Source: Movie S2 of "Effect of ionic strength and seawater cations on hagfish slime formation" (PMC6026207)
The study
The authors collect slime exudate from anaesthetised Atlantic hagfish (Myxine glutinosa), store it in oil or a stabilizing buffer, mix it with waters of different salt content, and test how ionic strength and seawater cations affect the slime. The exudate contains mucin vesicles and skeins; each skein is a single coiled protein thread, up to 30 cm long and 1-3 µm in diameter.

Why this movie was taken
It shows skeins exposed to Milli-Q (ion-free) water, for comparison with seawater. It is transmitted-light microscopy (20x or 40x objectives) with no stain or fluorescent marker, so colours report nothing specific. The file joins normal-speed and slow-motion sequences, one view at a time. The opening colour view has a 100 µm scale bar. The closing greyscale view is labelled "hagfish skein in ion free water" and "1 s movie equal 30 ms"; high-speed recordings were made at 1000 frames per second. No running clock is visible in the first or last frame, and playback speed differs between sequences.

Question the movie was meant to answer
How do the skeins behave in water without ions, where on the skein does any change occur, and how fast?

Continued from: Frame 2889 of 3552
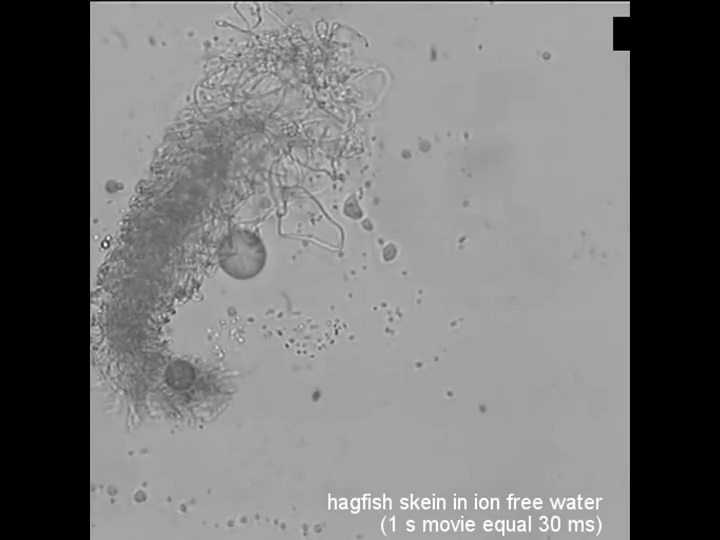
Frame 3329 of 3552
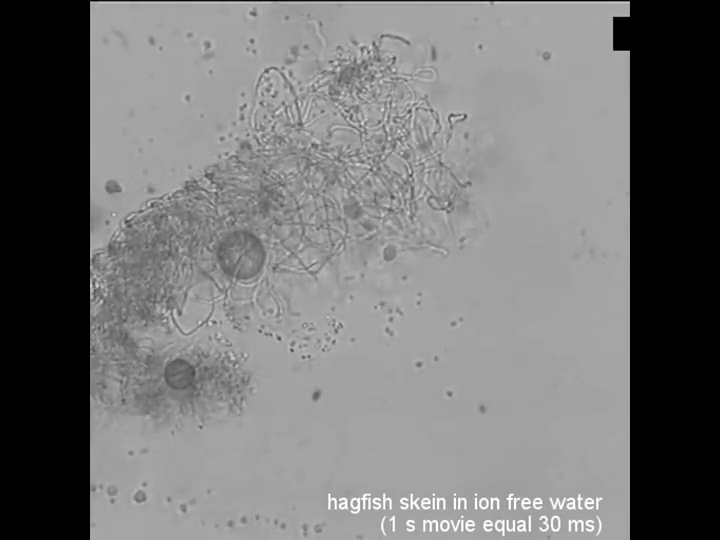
The skein's coils now separate through the middle of the body, turning most of its remaining dense band into a broad, translucent mesh over about 0.4-0.5 s, assuming 25-30 frames per second. Side-by-side arcs along the outer flank give way to crossing strands toward the first-opened end, suggesting that coils separate in order and then tangle.

The first-opened arm swings steadily over the large droplet while the brush at the small droplet stays nearly in place, tightening the bend between them. The droplets and granules on the glass barely move, so uneven swelling against a snagged end remains plausible, though flow higher up could push the arm.

From the inner flank, strands lengthen past the large droplet and one opens into an angular loop, while the earlier bight is overtaken by mesh. Loop release thus continues along the side, still without drawing the thread straight.

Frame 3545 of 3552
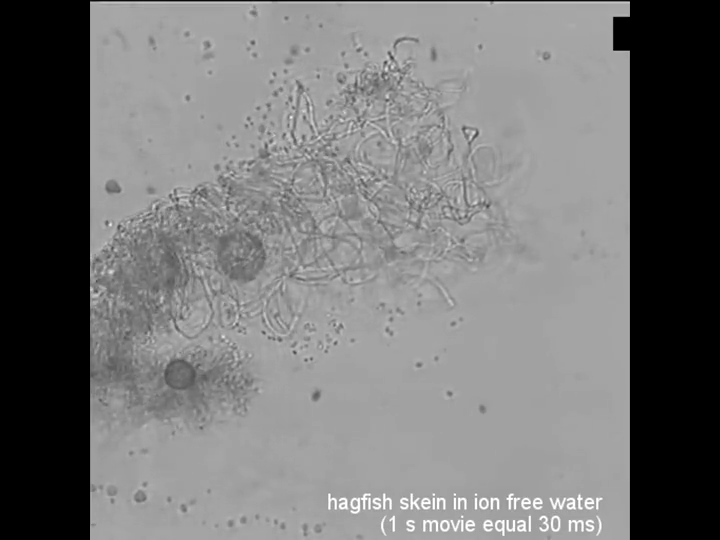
The skein keeps opening, but over these last 0.2-0.3 s (25-30 frames per second) its freed coils mostly spread and rearrange. The first-opened mesh slides steadily away from the bend and thins, its pale outer loops reaching farthest. The brush at the small droplet hardly moves. Granules once inside a flank loop are left outside as that loop moves on and narrows into a hairpin, probably by turning edge-on. Below the large droplet, an angular bight rounds off while a neighbouring loop lengthens, so the thread there is relaxing rather than being pulled taut.

A dark patch strengthens at the inner side of the bend, probably coils crowding or overlapping.

About 2 s after its first free strands appeared, ion-free water has opened this skein from one end to the other, leaving slack loops and some clustered coils. Salt is not required for release; stored strain and hydration remain likely drivers, with flow possibly assisting.

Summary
A hagfish skein is one coiled protein thread that must open quickly to help form slime. All five skeins, in four views, began opaque and packed, and all opened extensively in ion-free water. Fraying began at an end or surface, and loops came off in clouds or side-by-side layers. In the first view (frames 73-305), two skeins merged into a tangle about 610 µm across. A lone skein did the same without a neighbour, reaching about 590 µm (frames 321-617). These views carry no time label; if they are the normal-speed sequences, each took roughly 7-12 s, with visible playback holds.

Assuming 25-30 frames per second, the third skein was moved by the water front, stayed packed for over a third of a second, was swung again by flow, trailed loops roughly 0.7 s after the front and became hazy remnants over 5-6 s. The fourth frayed at its narrow tip within about 0.4 s of the view's start, before any visible sweep, and opened end to end over about 2 s. Hydration and stored coil strain are likely drivers, with flow assisting. Released thread stayed mostly slack and hairpinned.

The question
Skeins clearly unravel in water without ions, so salt is not required. Change usually starts at the narrower end, spreads along a flank and reaches the blunt end last (frames 385, 1129, 1569-2889); the lower skein of the first pair opened more broadly (frames 153-169). Free strands to openings at both ends took about 1 s in the best-timed skein (frames 1681-2695). Playback rate is assumed, wetting moments are uncertain, and five skeins are few.

This movie has no salt control, but the companion movies supply one. In 10 mM NaCl and 10% seawater, skeins also swell and loosen through the body. In 100-500 mM NaCl and modified artificial seawaters, loops leave mainly from one end while the body stays dense, in 100 mM NaCl for over a minute. Low ionic strength therefore seems to change both mode and speed. This contrasts with Pacific hagfish, whose skeins are inhibited by low salt, and with the earlier view that this species needs mixing and mucus (PMC4931674). Flow was never absent, so spontaneous release is supported, not proven.

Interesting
1. The narrower end opens first and the blunt end resists, in two skeins until it bursts into a brush (frames 1129, 2889). Thread in the gland thread cell is irregularly arranged apically and laid in ordered conical loops elsewhere (PMC4931674); if the narrow end is apical, disorder could weaken it. I am confident of the pattern, not the cause. Wet isolated skeins from either end in a microfluidic channel and compare the ends by electron microscopy.

2. Loosening skeins lengthen, the third to nearly twice its packed length and the fourth by about a third before bowing into a crescent beside fixed droplets (frames 689-1129, 2449-3545). Layers may swell apart along the axis, through unscreened charge or dissolving glue; a water-soluble glue is proposed for this species (PMC5550916). Confidence is moderate, because flow above the glass could help. Measure swelling against ionic strength, with tracer beads at several depths.

3. Released loops remain as rounded hairpins (frames 617, 3545). The thread may retain coil curvature, which could store length for later stretching. I am confident they are slack, but not that curvature is intrinsic. Stretch and release thread segments in ion-free water and seawater, and measure recovered curvature.

